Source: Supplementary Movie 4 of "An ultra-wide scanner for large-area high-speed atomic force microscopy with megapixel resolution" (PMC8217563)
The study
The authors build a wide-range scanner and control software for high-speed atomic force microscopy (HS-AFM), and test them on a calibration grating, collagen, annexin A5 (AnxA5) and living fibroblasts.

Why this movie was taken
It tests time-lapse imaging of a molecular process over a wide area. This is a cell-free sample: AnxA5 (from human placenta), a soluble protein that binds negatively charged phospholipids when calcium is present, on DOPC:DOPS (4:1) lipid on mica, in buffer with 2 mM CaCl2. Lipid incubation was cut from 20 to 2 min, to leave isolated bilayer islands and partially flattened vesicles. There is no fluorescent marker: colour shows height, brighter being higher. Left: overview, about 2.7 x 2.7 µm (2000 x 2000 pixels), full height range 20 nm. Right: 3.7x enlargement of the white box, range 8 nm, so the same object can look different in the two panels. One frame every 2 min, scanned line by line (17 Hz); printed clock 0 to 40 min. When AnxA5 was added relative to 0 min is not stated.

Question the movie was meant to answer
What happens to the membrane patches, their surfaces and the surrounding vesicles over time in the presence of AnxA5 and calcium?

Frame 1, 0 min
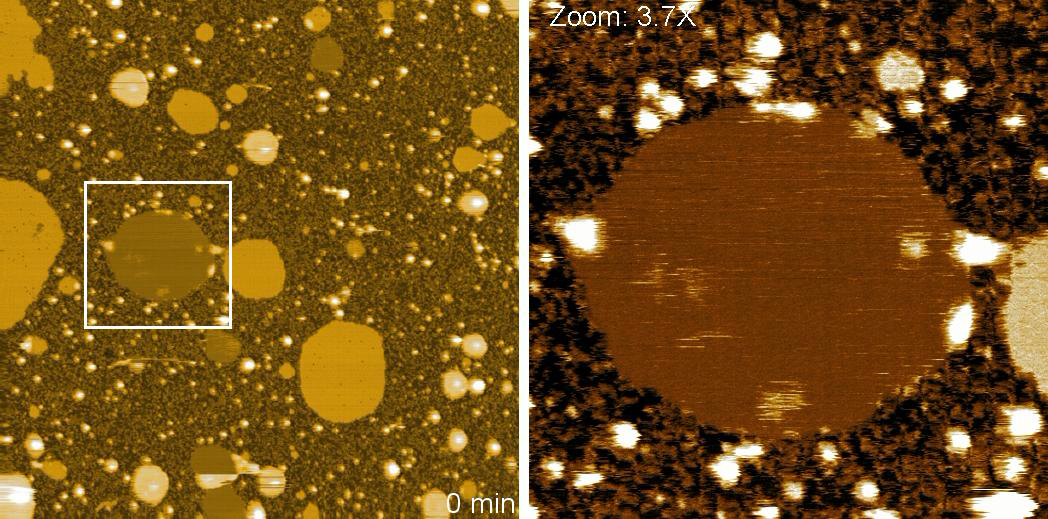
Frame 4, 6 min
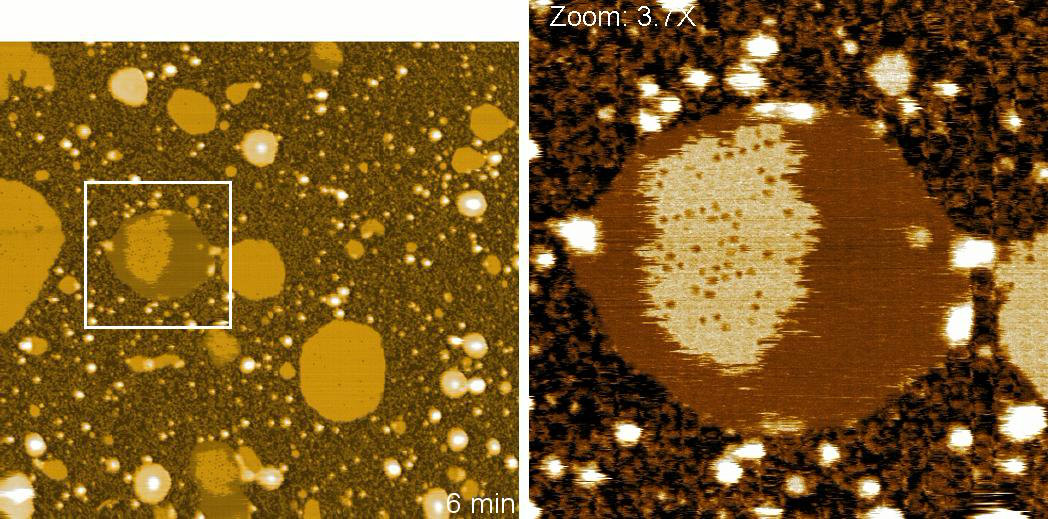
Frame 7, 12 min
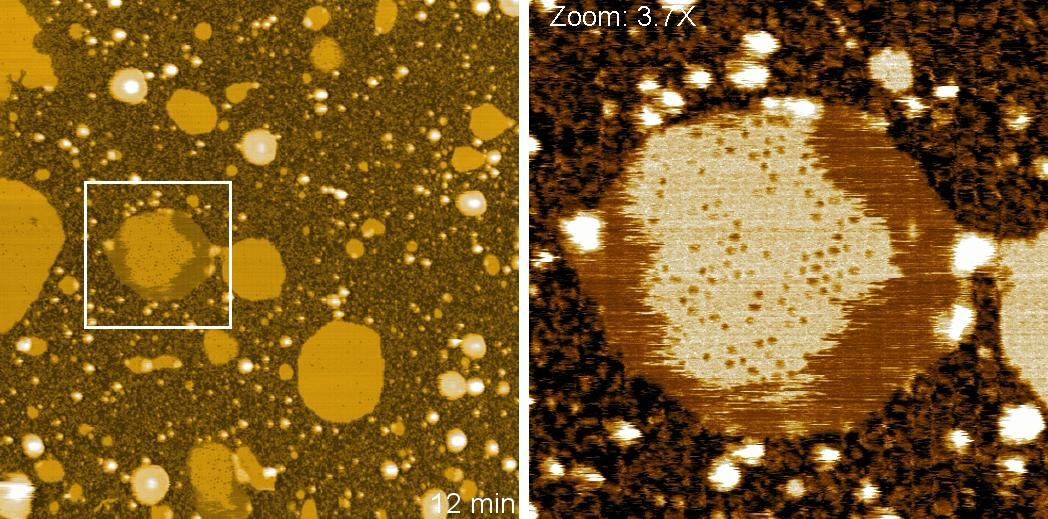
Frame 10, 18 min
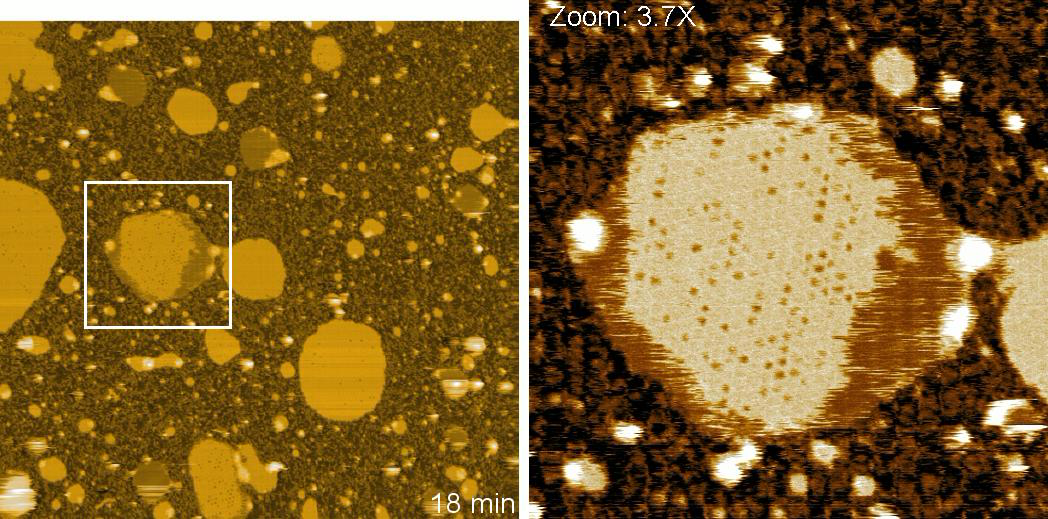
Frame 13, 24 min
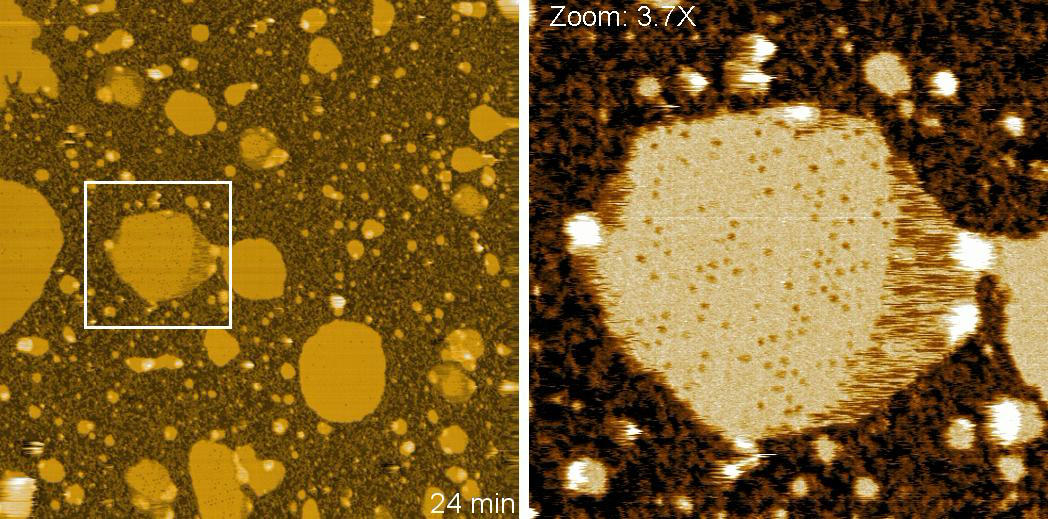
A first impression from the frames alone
A fixed spot, present before the crystal arrives, marks the last margin to close. A small fuzzy raised spot lies here at 0 min and is still seen in several frames to about 10 min. It stays in place and never grows into a sheet, while the sheet nucleates elsewhere. At 30 to 40 min a small bright feature, higher than the crystal, sits at nearly the same position inside the streaked gap. The last bare wedge may therefore contain a defect that was there from the start, such as trapped lipid, a membrane junction or a bump on the support. This differs from explaining the slow closure by rim curvature or tip disturbance alone. That the early and late spots are the same object is inferred from position only.

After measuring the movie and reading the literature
Small raised spot near the last-covered margin
On one membrane patch, a 25-nanometre raised spot seen before the annexin crystal reached it and a fainter bump seen later lie 24-40 nm apart, and neither can be shown to hold up the last gap.

The proposal was that a spot present before the annexin crystal arrived is still there at the end and marks the last gap. Two tests go against it. The early and late spots are 24-40 nm apart, and the late position is covered before the gap beside it. A third needed test, following one object through frames 7-13, cannot be done, because the crystal front hides it. All this concerns one island in one movie.

What is seen is more modest. In 6 of 6 frames from 0 to 10 min a compact patch about 25 nm wide sits near the right rim. It keeps its place in 4 of 6 frames; in frame 1 it is 17-24 nm away and in frame 5 8-17 nm away, by three fiducials. Later, from 26 min, a fainter bump is the top maximum of the coated area in 8 of 8 zoom frames, by a thin margin in 3. The overview supports it in 5 of 8 frames.

Neither spot singles out the gap. Of five raised patches on the bare bilayer in frame 1, only this one lies in the late margin; the other four sites close at frames 4, 4, 8 and 10. At equal distance from the nucleus, 4 of 13 test discs close at frame 20 or later, or never. The spot falls within that slow band, which is far wider than the spot. One bottom-rim patch also sits at a site never fully covered, but that window overlaps the mica edge.

I infer that the early spot is a small annexin aggregate, at about 60%. The paper uses that word for the t = 0 features, and Fig. 4 shows this spot at 0, 2 and 10 min. Against this, it lies below crystal height in the overview in 5 of 6 frames, and a bilayer in Movie 2, without annexin in its legend, carries a stationary bump. A lipid bump therefore stays possible at about 30%. Because the spot moved by up to 24 nm early on, one mobile object seen early and late is not excluded either (about 25%). The late bump may be a particle on the lattice, such as the one arrowed in Fig. 3B.

The nearest paper I opened, PMC6957514, reports small aggregates coalescing into a lattice within about a minute. What is left as new is one spot that neither grew nor dissolved for ten minutes. Its composition, and the cause of the slow closure, are untested.

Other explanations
1. Lipid or support bump, present from the start: about 30% for the early spot. For: compact, same place in 4 of 6 frames, stationary bump on 1 AnxA5-free island in Movie 2. Against: shifted in 2 of 6 frames. That it also causes late closure: about 7%; 4 of 5 frame-1 patches closed early, and the slow band is much wider than the spot.
2. Early and late spots are one object pushed or wandering 24-40 nm: about 25%. For: its own 17-24 nm shift between frames 1 and 2; an intermediate bump near (910,255) in frames 10 and 12. Against: track lost in frames 8, 9 and 11; nothing exceeds crystal level by more than other maxima before frame 14.
3. Late bump is a particle or adsorbed material on the lattice, separate from the early spot: about 50%. For: Fig. 3B of the source marks one bright particle on a finished lattice. Against: its nature cannot be tested here.
4. Scan or feedback artefact: <5% for the early spot; about 20% for the late bump, which lies by streaks, has a dark pit beside it in frames 19-20 and fails the overview test in 3 of 8 frames.
5. Late closure from distance to the nucleus, rim geometry, depletion or tip disturbance without the spot: about 80%, inferred.

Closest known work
PMC6957514 (Lin 2020; opened), nearest: HS-AFM of A5 on PS-containing patches; small aggregates form, coalesce into one lattice and cover the patch. Same: small aggregates before and beside a growing lattice. Differs: full cover in about 20-80 s, fast-moving aggregates; no long-lived compact spot in the passages read. PMC8217563 (source; opened): the same spot is visible and grouped under small aggregates; a bright particle on a lattice is arrowed in Fig. 3. PMC6255864 (opened): fast-moving membrane-bound A5 appears as fast-axis streaks, as in the gap here. PMC9778525 (opened; keyword search hit only references): not informative. PMC13088367 (abstract only): hydration of A5 assemblies, not growth. Left as new: one spot that persisted at least 10 min without growing, and one faint late bump; n = 1 each.

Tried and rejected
Registration on the left and top windows was weak early (0.33-0.77), so local fiducials were used. A first overview height reading from the printed white box was rejected because the box did not match the zoom and was redone with a fitted transform, mean r 0.85. Peak finding in frames 7-11 picks the crystal front, so no identity is claimed there. Hand-placed left patch sites (closing at frames 4 and 12) were replaced by segmented sites, closing at frames 4, 4, 8 and 10 with the bottom site. My first draft gave spot shifts of 12-16 nm; they are 17-24 nm (frame 1) and 8-17 nm (frame 5). The matched-distance test covers only 0 to 60 degrees, since the ring leaves the island elsewhere.

